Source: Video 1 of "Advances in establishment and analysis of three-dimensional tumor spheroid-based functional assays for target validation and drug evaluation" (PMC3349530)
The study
The authors grow human tumor cell lines as single spheroids in ultra-low attachment 96-well round-bottomed plates, and build assays of growth, migration, invasion and angiogenesis on them for testing anticancer agents.

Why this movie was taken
It illustrates the migration assay. Spheroids of two human glioblastoma lines, four days old, were each moved to a flat-bottomed well coated with gelatin, a matrix protein layer, in medium with low serum. No drug treatment is mentioned for this movie. Two panels are side by side, labelled in the frames: left U87MG (U-87 MG, adult glioblastoma), right KNS42 (pediatric glioblastoma). Grey transmitted-light images from an inverted microscope; no fluorescent marker. One image every 15 min over 70 h; no clock or scale bar is visible in the first and last frames. Day 4 spheroids in this study are typically 300 to 500 µm across.

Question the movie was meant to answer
What do the spheroid and its cells do over time on gelatin, and how do the two cell lines compare?

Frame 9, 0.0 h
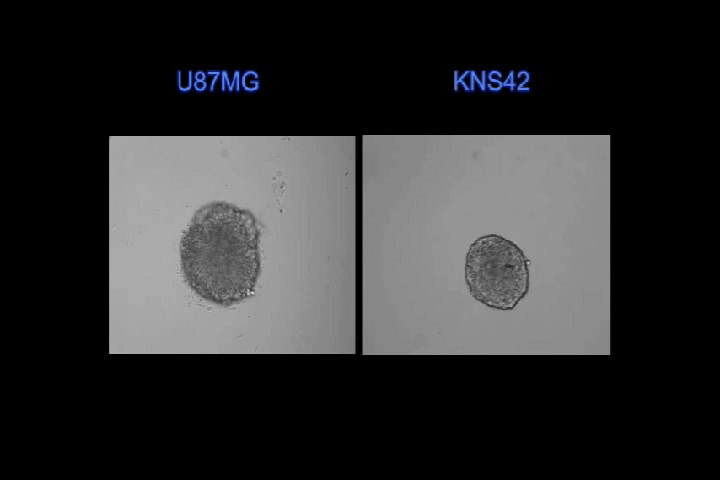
Each spheroid is a ball of a few thousand glioblastoma cells, probably, held together by cadherins and by matrix the cells made themselves over four days without a surface to grip. Gelatin, which is denatured collagen, now offers that surface. In other spheroid assays, rim cells bind such a coating through integrins, often helped by fibronectin adsorbed from serum or secreted by the cells, then push out actin-driven lamellipodia and pull themselves off the mass. The assay therefore sets cell-cell cohesion against adhesion and traction on the substrate, and low serum should limit the contribution of proliferation to spreading.

At the start, both aggregates are still intact and dense enough to block much of the transmitted light. The U-87 MG spheroid is the larger, with an uneven, lobed rim where cells seem more loosely packed. A few small bodies and thin flattened shapes lie on the gelatin close to its border; these may be the first cells to attach, or cells and fragments shed during transfer. The KNS42 spheroid is smaller and bounded by a smooth, sharp edge, suggesting tight cohesion, with almost nothing on the gelatin around it. Neither line has formed an outgrowth yet, so this is the baseline for migration.

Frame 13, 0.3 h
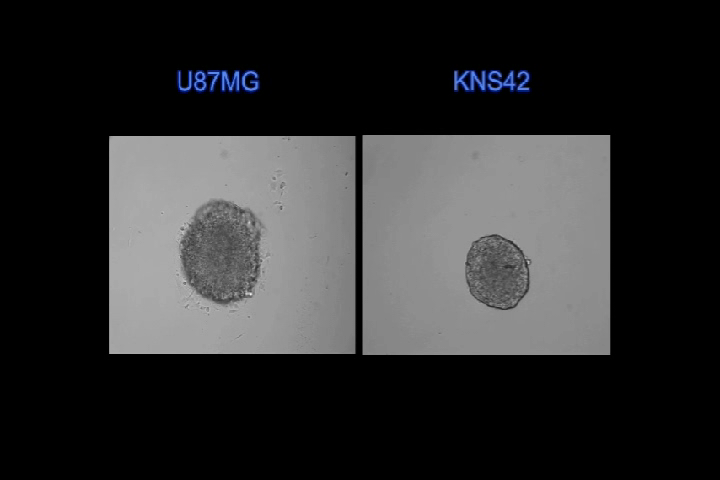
The U-87 MG spheroid is probably already making its first contacts with the gelatin. Over about 15 minutes, small bodies and short, thin shapes become more numerous or clearer along its lower and right borders, while its lobed upper edge shifts slightly. Integrin binding and early membrane protrusion can begin within minutes, so this timing is plausible for cells at the base of the ball. Settling or a small focus change could also bring material already on the coating into view, so I would not call it migration yet. The separate group of small bodies beyond the spheroid also rearranges a little, which fits either weakly attached cells or loose material.

The KNS42 spheroid stays compact and smooth-edged, with no cells extending onto the gelatin. Its lower corner looks slightly rounder, perhaps because the aggregate is settling or its surface tension is smoothing the outline. If the U-87 MG fringe persists and lengthens, that line has started earlier.

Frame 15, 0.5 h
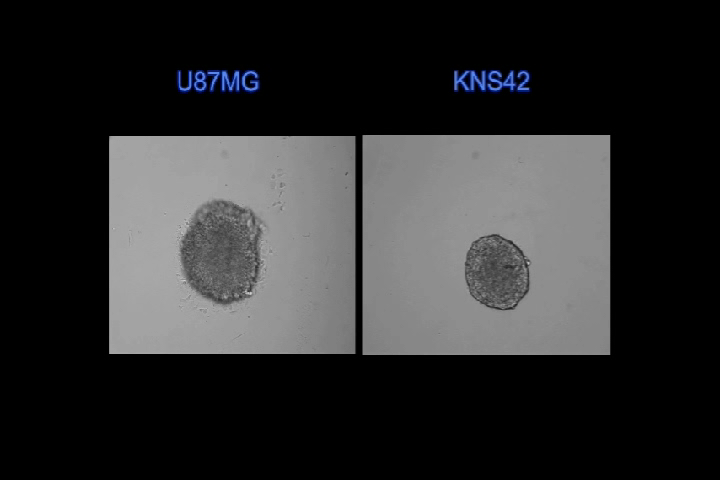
The U-87 MG spheroid is still in the attachment phase, and no cell has clearly left the mass in these 15 minutes. The thin fringe along its lower and right borders persists, which fits rim cells or shed cells holding onto the gelatin. It becomes slightly denser along the right flank but gains no clear length. Several of the small bodies at the lower border, and in the separate group beyond the spheroid, now look fainter and less sharply edged. Rounded cells lose contrast as they spread thin, so this may be early flattening. The spheroid's own surface texture barely changes, which argues against a large focus shift, but such small cells lie near the limit of what the image resolves. The loosely packed cells at its upper right shoulder have shifted slightly, probably as the aggregate settles.

The KNS42 spheroid is essentially unchanged, with a sharp rim and bare gelatin around it. Its cells may be adhering underneath, out of sight, but cohesion still holds the edge together. A lead for U-87 MG remains tentative.

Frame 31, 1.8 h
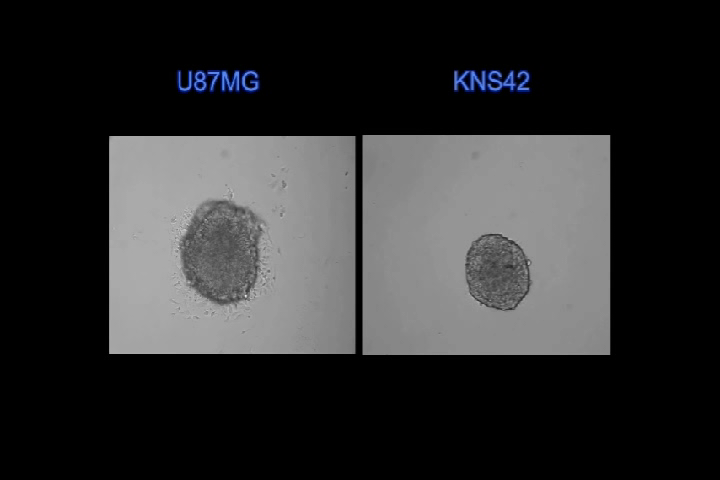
The U-87 MG spheroid has moved from attachment to early outgrowth. Its fringe now lines both flanks and the lower border, and on the right flank thin, elongated cells point radially outward. A small cluster has also emerged at the top margin and lengthened. Rim cells are probably gripping the gelatin through integrins and pulling outward with actin-driven protrusions. A little over an hour is too short for division to build this fringe, so spreading and migration must supply it, though focus may sharpen some cells. The ball itself has not shrunk, so only a small fraction of its cells has left.

The separate group beyond the spheroid has drawn together into two small clumps, which favours living, adherent cells over the loose material I considered earlier.

The KNS42 spheroid keeps its smooth rim and bare surroundings, with one small body still attached at its edge. The U-87 MG lead is now convincing; KNS42 may have stronger cohesion or slower adhesion, which these images cannot separate.

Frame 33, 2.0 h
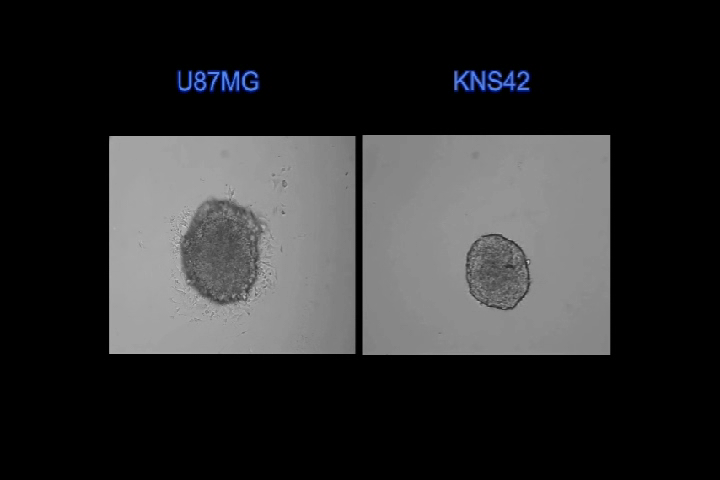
The U-87 MG fringe is extending slowly, as its cells change from rounded bodies into thin, elongated migrating cells. Along the lower border and both flanks they now look more drawn out, many pointing away from the mass, and the tuft at the top margin persists. This shape change probably reflects polarisation, with actin protrusion at the front and myosin contraction drawing in the rear. The front has gained little distance in 15 minutes and the ball is about the same size, so spreading accounts for more of the change than net travel. Sharper beads on its upper right shoulder may be only a focus effect. The two outlying clumps look slightly more compact, again fitting living cells that adhere to one another.

The KNS42 spheroid keeps its outline, and the small body stays attached to its edge. Faint, short bristles along its right rim could be first protrusions, but they are near the limit of what the image resolves. No cell has left.

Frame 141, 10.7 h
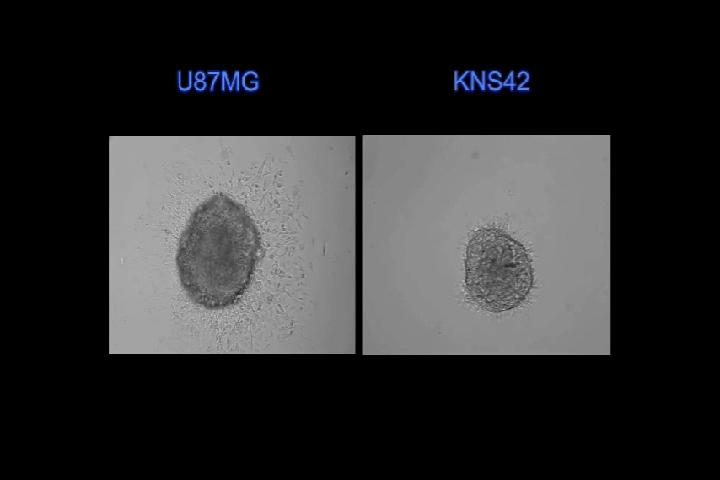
U-87 MG has entered sustained radial migration: its fringe has become a broad halo on all sides, and many cells on the right flank are separate, spindle-shaped and well clear of the mass. If this spheroid is about 500 µm long, the front has advanced roughly 15 µm per hour, plausible for crawling glioma cells; U87-MG aggregates spreading on plastic gained about 21 µm per hour in diameter (PMC3184095). Outward polarity may reflect crowding near the ball, pulling between neighbouring cells or contact inhibition of locomotion; random movement alone did not explain dispersal from other U87 spheroids (PMC7783155). The ball loses cells yet covers about a tenth more area than at 2.0 h and elongates, with a pointed top, so it is probably flattening as cells leave from its base, with traction perhaps pulling on it. The front has overtaken the outlying clumps, and cells have reached the lower field edge.

KNS42 now has its own outgrowth. Short processes first show at its upper rim by about 3 h, then spread around it, and by 10.7 h they surround much of the rim while the aggregate covers nearly a fifth more area than at the start. Almost all remain joined to it, suggesting that its cells now grip gelatin but cohesion still limits release. KNS42 is therefore delayed, not unable to adhere.

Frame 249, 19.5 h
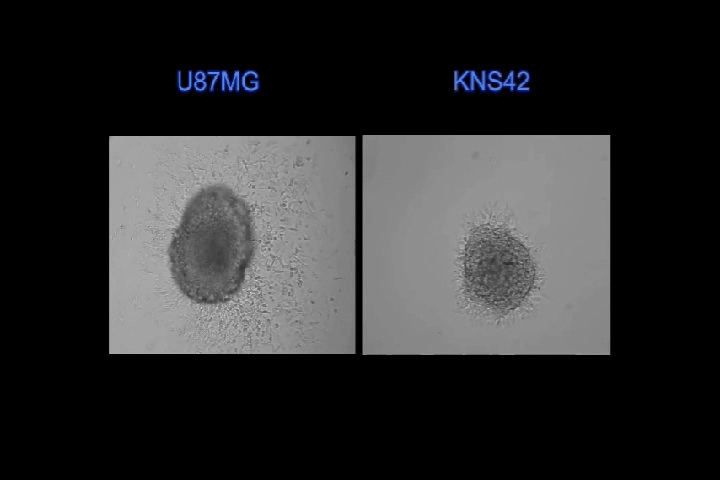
U-87 MG keeps feeding cells onto the gelatin: the halo has grown denser and wider, and cells have now reached the upper and lower field edges while the front on the flanks is still advancing. If the spheroid is about 500 µm long, the right-hand front gained roughly 10 µm per hour, no faster than before. Many cells near the right flank now look compact and rounded among the spindles; they could be newly emerged, dividing or loosely attached. In other U87 spheroid cultures, in collagen, cells were rounded near the spheroid and elongated farther out (PMC4506363), which fits recent emergence. The ball's outline grew by nearly a tenth despite this loss. Its pointed top rounded off by about 15 h, its upper part became paler and a darker centre stands out. This fits a mound thinning at its edges, although a dense or dying core could also darken it. From about 15 h it drifts slowly up and left, probably because traction around it is uneven.

KNS42 now spreads as a coherent collar. Its processes have roughly doubled in reach, longest at the upper left, and have blurred much of the sharp rim. Almost no cells separate, so adhesion and traction have improved while cell-cell cohesion probably still holds the sheet together.

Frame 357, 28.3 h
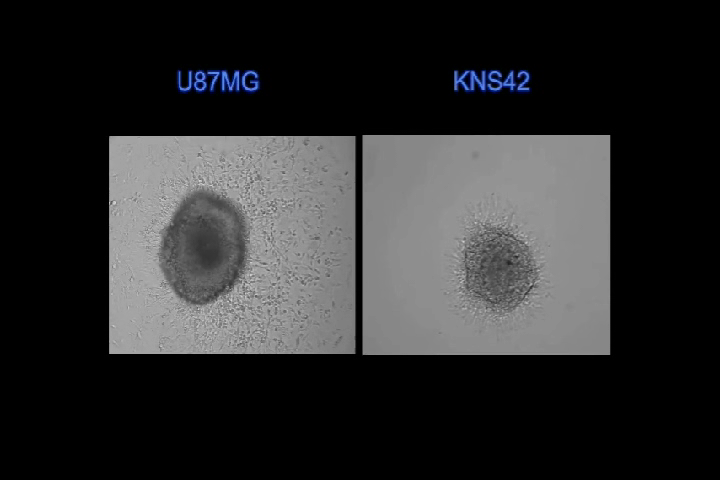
U-87 MG continues to disperse while its remaining mass rounds up. The ball becomes shorter and slightly wider, mostly after about 25 h, as its upper end draws in and it keeps drifting left. Cortical tension and cell-cell cohesion could round it, with uneven traction pulling it along. Its centre darkens steadily and its upper rim is no longer pale, so I would now retract the idea of a mound thinning at its edges; compaction, or a dense or dying core, fits better. On the right, migrated cells are spread out to the field edge, mixing spindles with compact, rounded cells. With the front reaching the edges on every side, its speed can no longer be judged.

KNS42 keeps lengthening its collar all round, most clearly at the top, by perhaps 3 to 5 µm per hour if both panels share a scale. Its body barely shrinks and almost every process stays attached, so the cells are still advancing together, probably because cohesion still outweighs traction. One small separate body crosses the bare gelatin toward the spheroid and meets the upper tips at about 27 to 28 h. It may be a lone cell or a drifting particle, and it shows that a body at the margin need not have been released from the collar.

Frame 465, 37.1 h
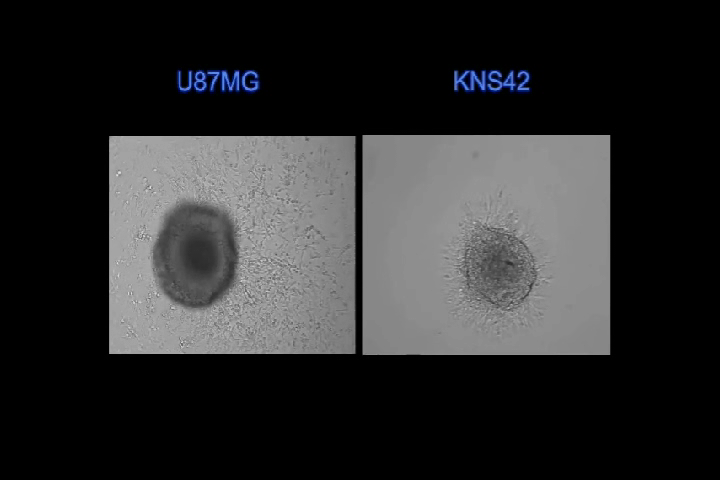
U-87 MG is still rounding up its remaining mass while the cells already on the gelatin remodel. The ball loses about 6% of its length with little change in width, mainly as its top draws down, and it keeps drifting left. Its centre becomes a darker, better-defined core inside a paler ring. Compaction under cell cohesion and cortical tension, with continuing cell loss, could explain both; a dying core is possible, but nothing here marks death. On the right, many compact, rounded cells have given way to thin, elongated ones, some apparently touching in a loose mesh. This favours late spreading over lasting weak attachment, though focus may contribute. Bright, rounded cells and clumps appear on the far left late on, perhaps dividing, detaching or aggregating.

KNS42 extends its collar only slightly, with no clearly favoured side. Its upper left shoulder looks drawn out and its lower body paler, suggesting that traction is starting to flatten the aggregate. Nearly all processes remain attached, so cohesion still appears to limit dispersal.

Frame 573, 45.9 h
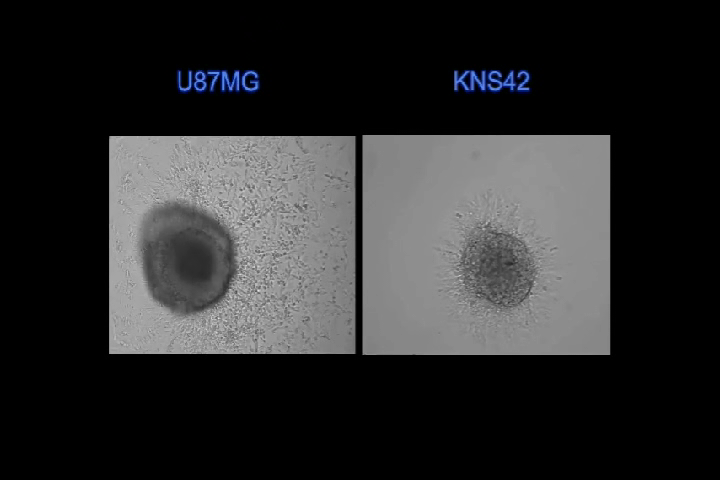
U-87 MG's remaining mass stops rounding up and deforms toward one side. Its upper left shoulder bulges outward, mostly after about 41 h, while the opposite flank barely moves. The dark core shifts the same way, about half as far as the bulging rim, and the whole mass covers roughly 16% more area. The bulge is pale and soft-edged, which fits a thinner lobe lying partly above the focal plane, as if uneven traction were tipping or stretching the ball. Local growth is possible but would have to be fast for low serum.

Most of the bright, rounded cells on the far left fade by about 40 h, leaving thin, attached cells, and a few return near 44 h. Re-spreading is likelier than mass detachment, though cells could have left the field. On the right, compact bodies return among the spindles; cell shape there fluctuates with focus, so my late-spreading reading is weaker.

KNS42's collar lengthens again, more clearly sideways and downward than upward, and a few cell bodies now sit at or just beyond its tips, perhaps the first releases. Its drawn-out shoulder has rounded again, which argues against sustained flattening and suggests that cohesion still restores its shape.

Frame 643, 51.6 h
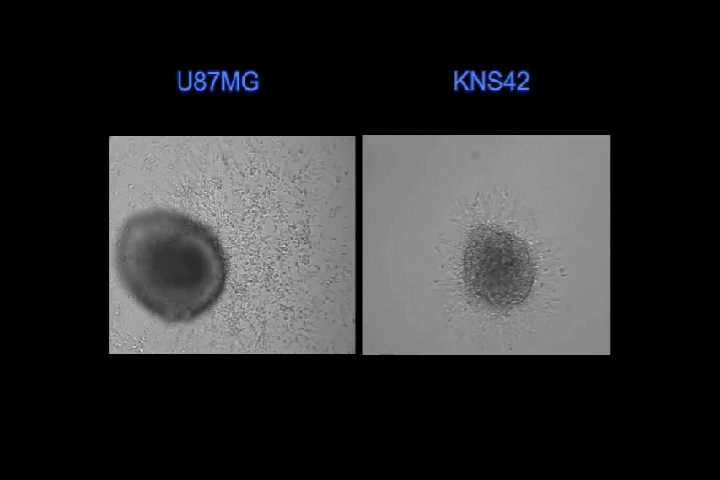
U-87 MG's remaining mass now shifts bodily toward the side where it bulged. Its leading flank advances steadily, about three times as far as the trailing flank withdraws, and the core follows, broadening and losing its sharp border. The lobe merges into a smooth oval, roughly a sixth wider but no shorter. Whole-mass movement makes local growth less likely as the main cause; uneven traction probably drags, tips or flattens the ball, with cohesion keeping it whole. Tipping could also widen the core's projection without the core growing. The trailing side leaves a dense field of migrated cells on the gelatin. Bright, rounded cells reappear on the far left, so rounding there seems reversible or recurrent, though focus contributes.

KNS42 gains some reach, most clearly downward, where its processes reach the field edge from about 48 h. More compact cell bodies now sit at the collar's outer margin on both sides. This supports the first releases I suspected, though many may remain tethered by thin processes. The aggregate keeps nearly its full size, so cohesion still appears to restrain dispersal.

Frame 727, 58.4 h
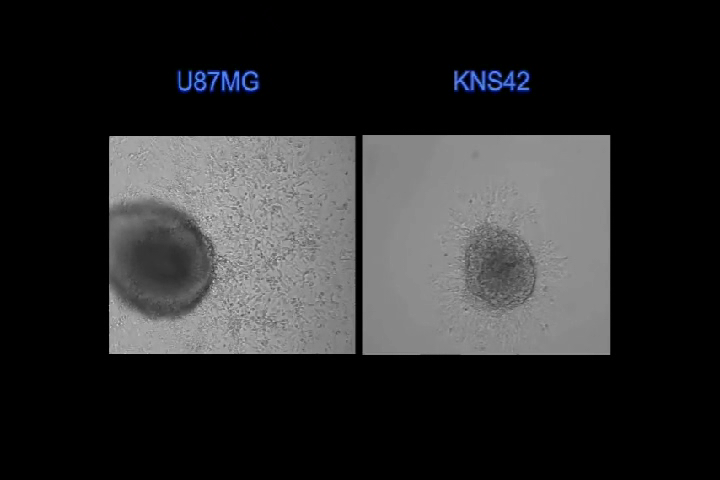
U-87 MG's remaining mass keeps moving as one body, and its trailing flank withdraws steadily from ground it held earlier. That flank gives up roughly a tenth of the ball's width over the interval, a little faster after about 55 h, while the core moves the same way. The migrated cells left behind show no matching shift, which argues against stage drift. Probably the cells on the leading side pull harder, or trailing adhesions give way one after another, while cohesion transmits the force across the ball. A few thin cells still bridge the retreating rim and the gelatin. The leading side has left the field, so further widening or flattening can no longer be judged.

KNS42's collar gains little visible reach, although its lower processes already meet the field edge and processes on the right gather into a clearer tuft. The body keeps its size with a slightly rounder rim. Some of the compact bodies at the collar's margin fade, but others appear, and small bodies that look isolated become slightly more numerous overall. They could be released cells or thickenings on processes too thin to see, so release is plausible but not proven.

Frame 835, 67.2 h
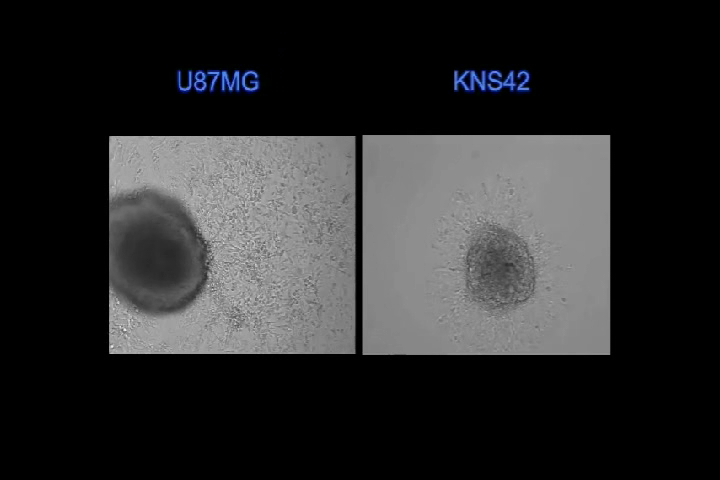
U-87 MG's remaining mass changes course: its sideways retreat slows and nearly stops, and it now moves and stretches along its long axis. Its upper end rises steadily, three to four times as far as its lower end follows, so the visible part lengthens by roughly 7%. The trailing flank withdraws only slightly, about half of it before 61 h. Traction has probably shifted toward the upper side, though tipping could look similar. The core becomes darker and broader, which fits a thicker light path or tighter packing; a dying core remains possible. Small cells bead the trailing rim, perhaps still leaving or losing their grip. On the gelatin below that flank, a loose patch of migrated cells condenses into a dark cluster, probably through cell-cell adhesion; some migrated U87 cells also re-clustered around spheroids in other work (PMC7783155). Bright, rounded cells return on the left from about 62 h and partly fade, again suggesting recurrent rounding.

KNS42 extends its collar slightly upward. Its right tuft thins into separate-looking bodies farther out, and isolated-looking bodies around the collar rise to about a dozen, making release of some cells more plausible. Its body stays nearly the same size, so dispersal remains minor.

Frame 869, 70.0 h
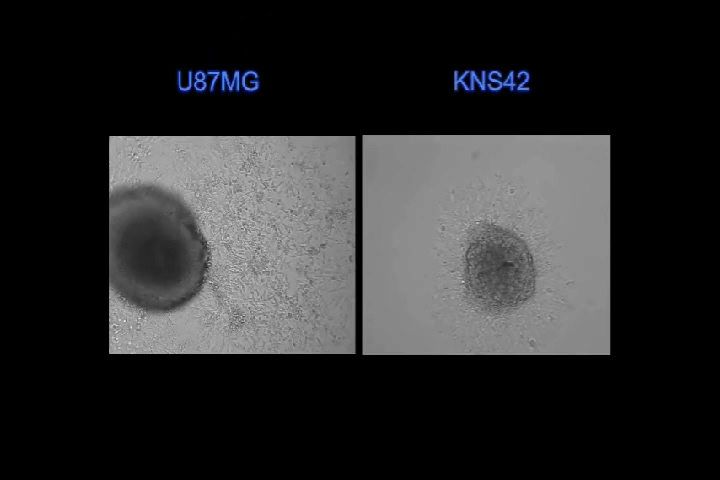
U-87 MG's remaining mass nearly settles: its upper end still creeps upward by a few percent of its length, while the lower end and trailing flank barely move. The new feature is a thin strand running from the trailing rim to the dark cluster on the gelatin, clear from about 68 h and persisting. It probably consists of cells aligned under tension between two cohesive, contractile groups, or cells following one another along a shared path; a crease in the cell layer is also possible. The cluster itself persists, supporting adhesion among migrated cells. Rim cells still bead that flank, without clear release.

KNS42's collar gains little reach, and its upper shoulder rises only slightly. The collar has become looser and more granular, with more than a dozen isolated-looking bodies in and beyond its outer part. Only several can be followed at one spot for an hour or more, so some cells have probably been released, but their number is uncertain.

Over 70 h, U-87 MG migrated early and dispersed widely as individual cells, yet kept a large, mobile core. KNS42 started later and advanced mostly as an attached collar that loosened toward the end, consistent with stronger cohesion, weaker traction or both.

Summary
The assay sets adhesion and traction on gelatin against the cohesion holding each spheroid together. Known mechanisms elsewhere are integrin binding, actin protrusion and myosin contraction; none was labelled here. At 0 h both spheroids were intact. U-87 MG cells fringed their spheroid by 1.8 h, formed a wide radial halo by 10.7 h, reached the lower and upper field edges by about 14 h, and filled the field on all sides by 28.3 h as scattered spindle-shaped and rounded cells. The remaining mass stayed large, developed a dark core, and from about 15 h drifted to one side. It moved fastest around 46 to 58 h, was partly out of view by about 52 h, and left a dense field of migrated cells behind. KNS42 put out its first short processes at about 3 h and formed a collar by 19.5 to 28.3 h. The collar kept lengthening gradually, met the lower field edge from about 48 h, and became more granular by 70 h, with isolated-looking bodies increasing from a few to more than a dozen, while the aggregate stayed in place.

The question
Both lines spread on gelatin, but differently. U-87 MG started within two hours, dispersed farther and released many individual cells (1.8, 28.3 and 51.6 h). KNS42 first protruded an hour or two later, lagged much further in spreading, and advanced about half a spheroid width, mostly as an attached collar (28.3 and 70.0 h). The movie answers the comparison of timing and extent clearly, and the rest only partly. It shows one spheroid per line, and U-87 MG began larger. The U-87 MG front and then its mass left the field, and KNS42 met its lower edge, so final distance cannot be fully measured. Without markers, I cannot separate cohesion from adhesion or traction, division from migration, or always tell KNS42 processes from lines of cells.

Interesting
1. The U-87 MG mass moved as one body from about 15 h. Uneven traction may drag or tip it. The movement is clear, since migrated cells beside it did not shift with it, but the cause is a guess. Traction force microscopy, wider fields, replicate wells and myosin inhibition would test it.

2. The U-87 MG mass covered about a quarter more area by 23 h, eased back slightly by 37 h, and covered roughly 55 to 60% more by 51.6 h than at 0 h, despite losing cells, while its core darkened. Proliferation, flattening or tipping could enlarge it; compaction, thickness or death could darken the core. I am fairly sure of the changes, not of the explanation. Three-dimensional imaging with division, hypoxia and death markers, plus a division block, would separate these.

3. Migrated U-87 MG cells condensed into a cluster by 67.2 h, joined to the mass by a thin strand, clear from about 68 h. This suggests renewed cell-cell adhesion or following along a shared path; re-clustering of migrated U87 cells has been seen elsewhere (PMC7783155). I am moderately sure of the cluster, less of the strand. Sparse labelling with cell tracking, cadherin blocking and cutting the strand would test this.

